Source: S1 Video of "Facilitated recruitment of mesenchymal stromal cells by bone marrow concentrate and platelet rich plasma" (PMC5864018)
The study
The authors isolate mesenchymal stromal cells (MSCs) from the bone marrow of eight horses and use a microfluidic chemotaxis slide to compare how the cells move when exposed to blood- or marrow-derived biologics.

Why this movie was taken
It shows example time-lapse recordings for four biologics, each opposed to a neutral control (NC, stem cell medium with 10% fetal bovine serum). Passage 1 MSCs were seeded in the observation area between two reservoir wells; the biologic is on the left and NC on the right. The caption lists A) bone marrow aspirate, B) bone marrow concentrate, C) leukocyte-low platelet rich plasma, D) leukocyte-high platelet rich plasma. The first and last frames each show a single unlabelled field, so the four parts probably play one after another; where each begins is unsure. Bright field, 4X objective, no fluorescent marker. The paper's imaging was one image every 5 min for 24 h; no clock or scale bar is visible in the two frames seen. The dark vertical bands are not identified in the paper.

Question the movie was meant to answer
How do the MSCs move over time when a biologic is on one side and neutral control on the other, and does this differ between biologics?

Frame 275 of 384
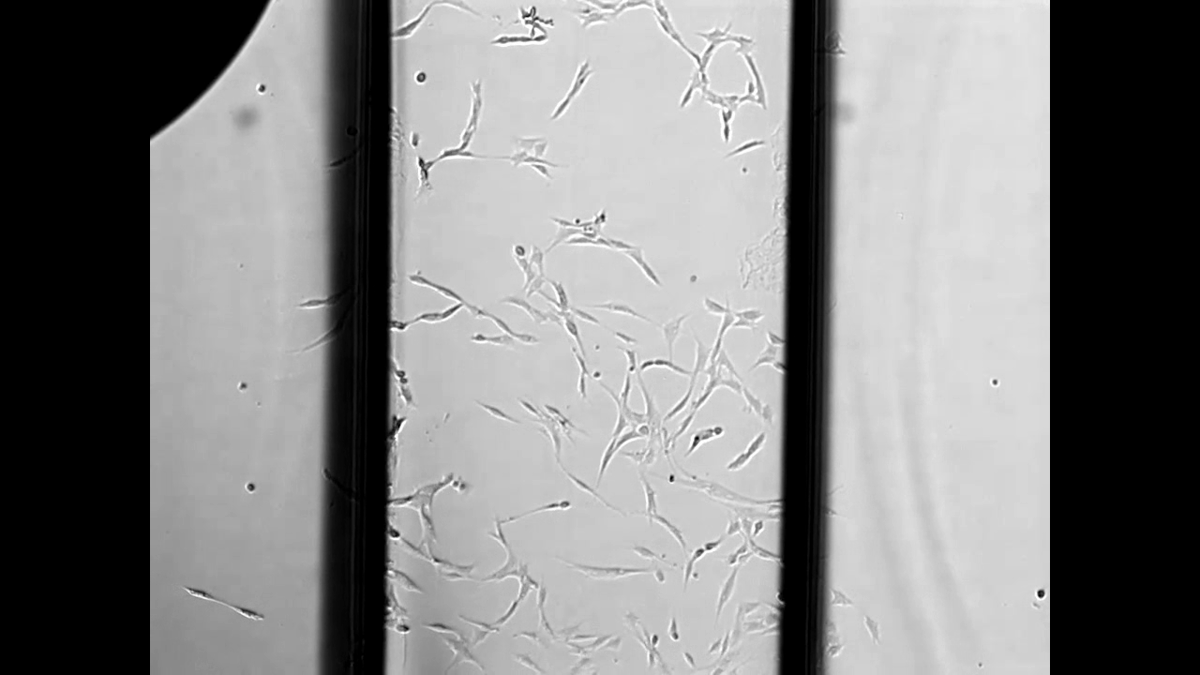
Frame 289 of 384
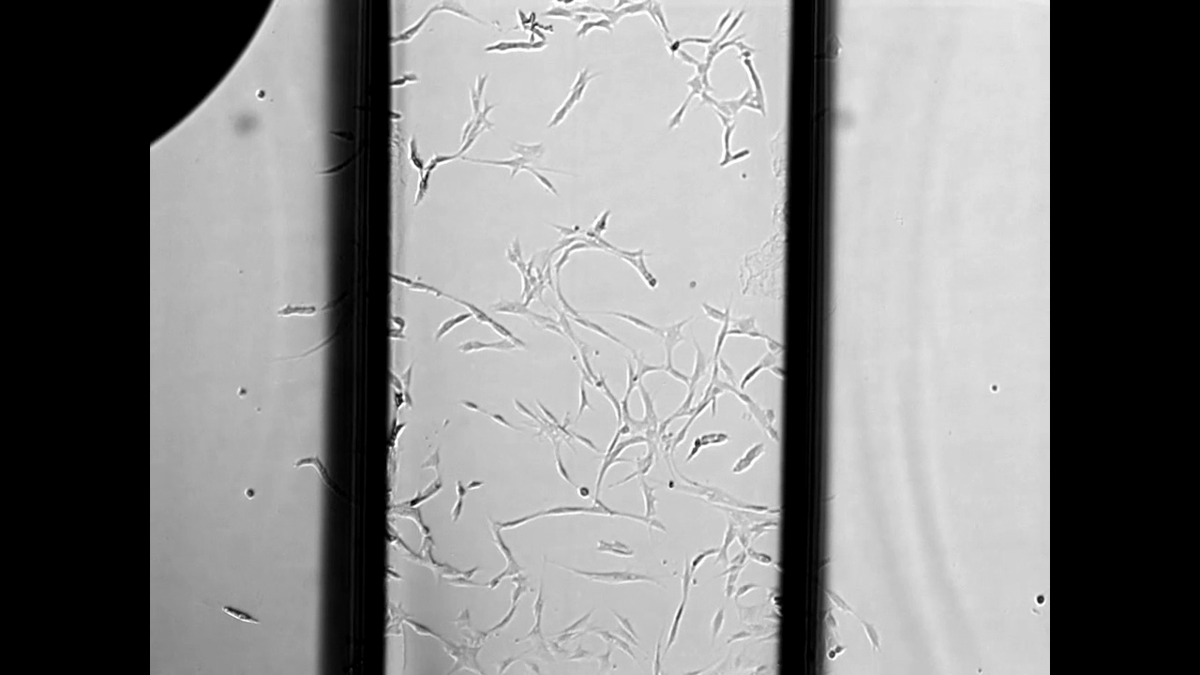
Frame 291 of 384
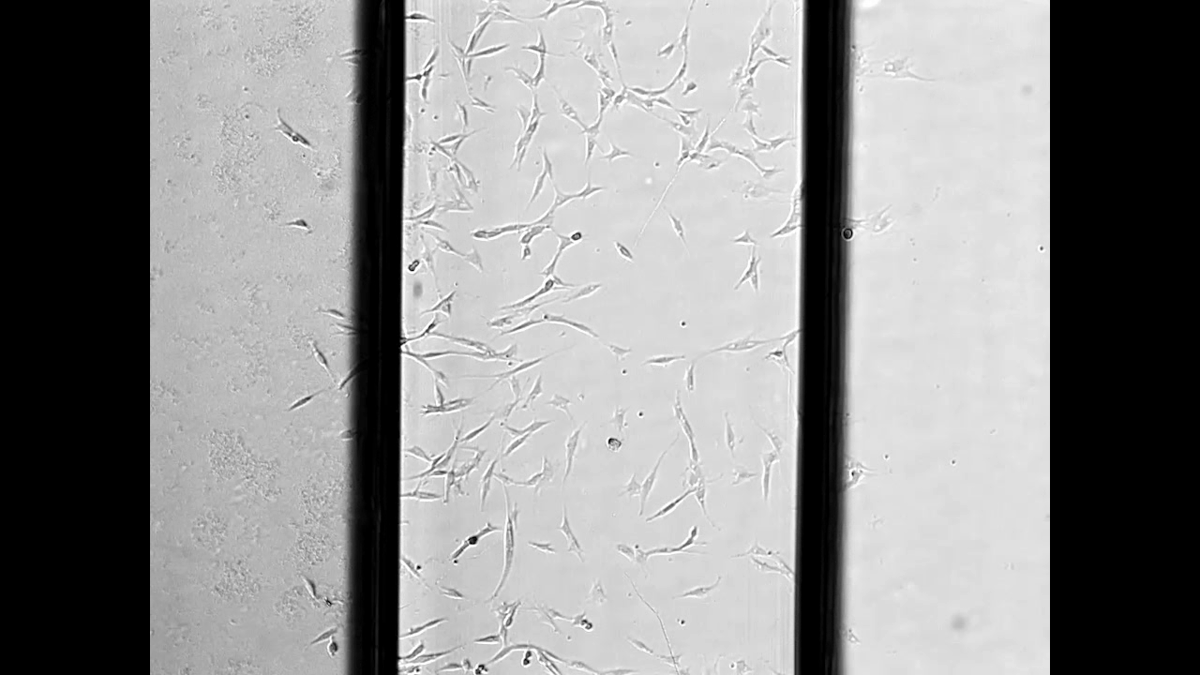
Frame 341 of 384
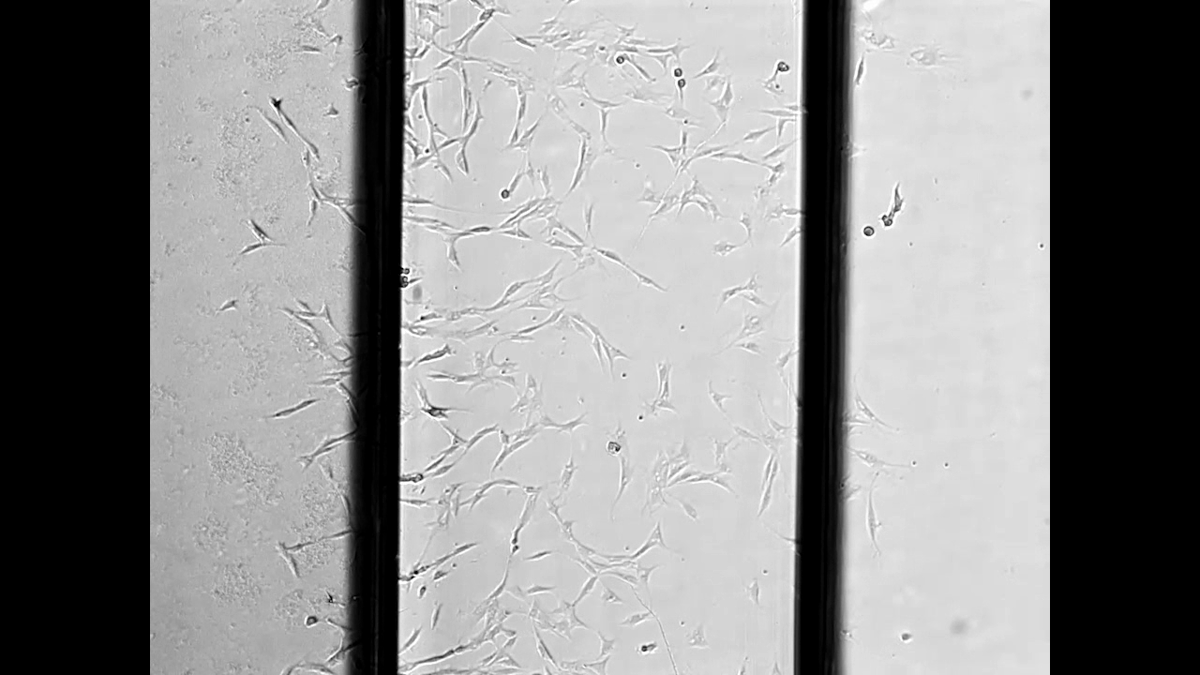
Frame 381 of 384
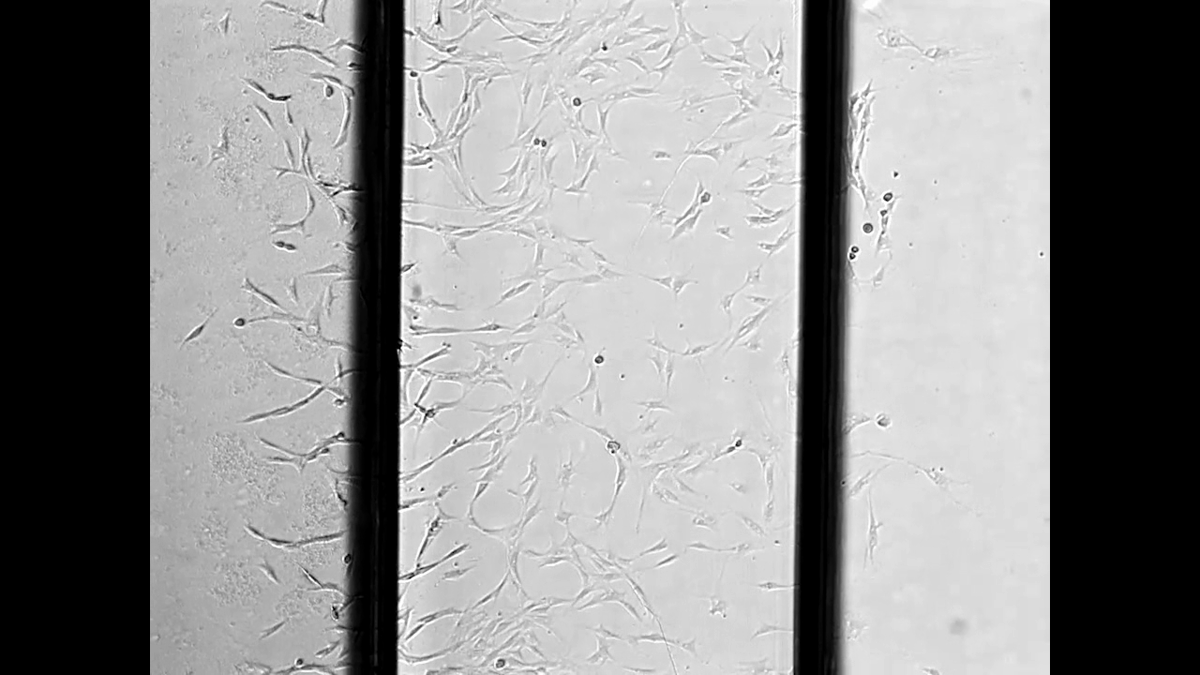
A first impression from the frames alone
The strongest inward alignment is inside the reservoir, where the designed gradient should be weak. Seen: MSCs past the biologic border become a band of long cells pointing into the compartment. Most mid-field cells in the observation area keep mixed axes. Known: chemotaxis slides of this kind are designed to hold the gradient across the thin observation area, with reservoirs close to uniform. Inference: the reservoir cells may be following something else, such as a local gradient from the settled granular material, crowding outward from the border, or tension and matrix aligned across the step. Directed entry and alignment after entry may therefore be separate processes.

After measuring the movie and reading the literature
Cells entering plasma reservoir are not specially aligned
In one field, horse stromal cells inside the platelet-rich-plasma reservoir move towards it more consistently than cells in mid-channel, but no more so, and no better lined up, than cells just before the border.

What this movie cannot test comes first: there is no dye map, no equal-biologic control and no filtered plasma, so the cause of any alignment in the reservoir stays open. One measurement also went for the first reader: cells inside the plasma reservoir move towards it more consistently than cells in mid-channel (57 of 75 steps against 203 of 366; cosine difference 0.33 [0.21,0.47]).

The claim under test was stronger, that the best inward alignment in the field lies inside the reservoir and may be a separate process from entry. The field is the leukocyte-high plasma example of Fig 4. The band of long cells is real: oriented signal in the reservoir grows from 3.1% to 17.6% of area and reaches about 95 um deeper. The superlative fails on the comparison the reader did not make, with the channel just before the border. There, 118 of 158 steps go towards the biologic, the same bias as in the reservoir (difference -0.02 [-0.16,0.12]); cells deeper than about 100 um are no more biased (28 of 37). Cell axes agree: 53% of 55 hand-traced reservoir cells, 53% of 36 near-border cells and 48% of 93 mid-field cells lie within 30 degrees of inward. Automated order puts the reservoir below the near-border channel at low thresholds and level with it at strict ones. A narrow strip at the strictest setting ranks the reservoir higher, 0.46 against 0.32 and 0.18, with overlapping intervals, and the control-side channel reaches 0.47.

The simplest reading, an inference, is one process: bias builds up towards the border and is carried across it. Motion in the channel runs left on the plasma side and right on the control side, so outward spreading, one of the reader's own suggestions, may contribute. A diffusion model using published slide dimensions keeps about 80% of the gradient at the mouth and a third at 100 um, but the relative gradient falls faster, so the imposed gradient alone does not explain the deepest cells. Granules look an unlikely guide by eye; part 2 lacks visible patches and cells still enter, yet it shows no significant alignment, so it does not settle the point.

None of the three other parts shows significant reservoir alignment. The paper reports entry but pools by treatment (Figs 3, 5, 6) and stops tracking at the border. The nearest idea elsewhere, a directed front with undirected followers, fits only partly.

Verdict: entry is real and already shown; an extra step of alignment inside the reservoir was not found in this one field of about 28 distinct images, and small differences cannot be excluded.

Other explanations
1) Outward spread from the seeded strip as a main driver (30-40%; one of the reader's own options). For: channel motion diverges, left at the biologic side and right at the NC side. Against: far more cells enter the biologic side, and the paper reports preference over NC in eight horses. NC is itself 10% FBS put into 1% FBS medium, so rightward motion may be attraction. 
2) Contrast makes reservoir axes look more aligned (contributor, about 60%). For: dark, isolated cells; the orientation advantage depends on threshold and is not significant by hand trace. Against: it does not explain the stronger motion bias than mid-channel. 
3) Settled granules as a local source or adhesive (about 5%). Against: no visible patches in part 2, yet cells enter, though without significant alignment, so part 2 does not rule granules out as the aligner. By eye, cells in part 4 pass over and between patches. Not measured. 
4) Cell-made gradient at a leading front (about 8%). For: bias increases towards the front from mid-channel. Against: deepest cells are not more biased than near-border cells (28 of 37 vs 118 of 158 left), but n is small. 
5) Tension or matrix across a step (about 3%). I infer from the chamber description that the bands mark a ceiling edge, not a floor step; untested.

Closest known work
PMC5864018 (source, opened in full): nearest; same field in Fig 4, entry reported, orientation and post-entry motion not measured. 
PMC3118187 (u-Slide Chemotaxis, opened in part): same chamber design, linear gradient in the observation area, edge peak about 70% of expected, put down to dilution next to it. Other cells; passages read do not describe cells in a reservoir. 
PMC4794234 (self-generated gradients, opened in part): directed front, undirected followers, distorted gradients in bridge chambers. Similar rise of bias towards the front; differs in organism and in our near-border cells being as biased as the deepest. 
PMC8382254 (platelet-lysate hydrogels and human MSCs, opened in part): Ibidi slide, tracked migration; no reservoir orientation in passages read. 
PMC3001854, PMC7066204: search listing only. 
Left as new: only the measurement that bias is level across the border in one field.

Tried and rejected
Threshold-and-label segmentation merged touching cells and missed pale ones (an earlier version returned nothing). First block matching was contaminated by vertical jitter (up to 10.8 px) and static granules; redone and revalidated. First part 2 bands included the dark wall, giving a false S of -0.96, redrawn. A first pixel-orientation run gave end values 0.31 reservoir, 0.30 near-border, 0.37 NC side, in line with the later ones. Searches found no report of MSC orientation inside this slide's reservoir; weak evidence of absence.

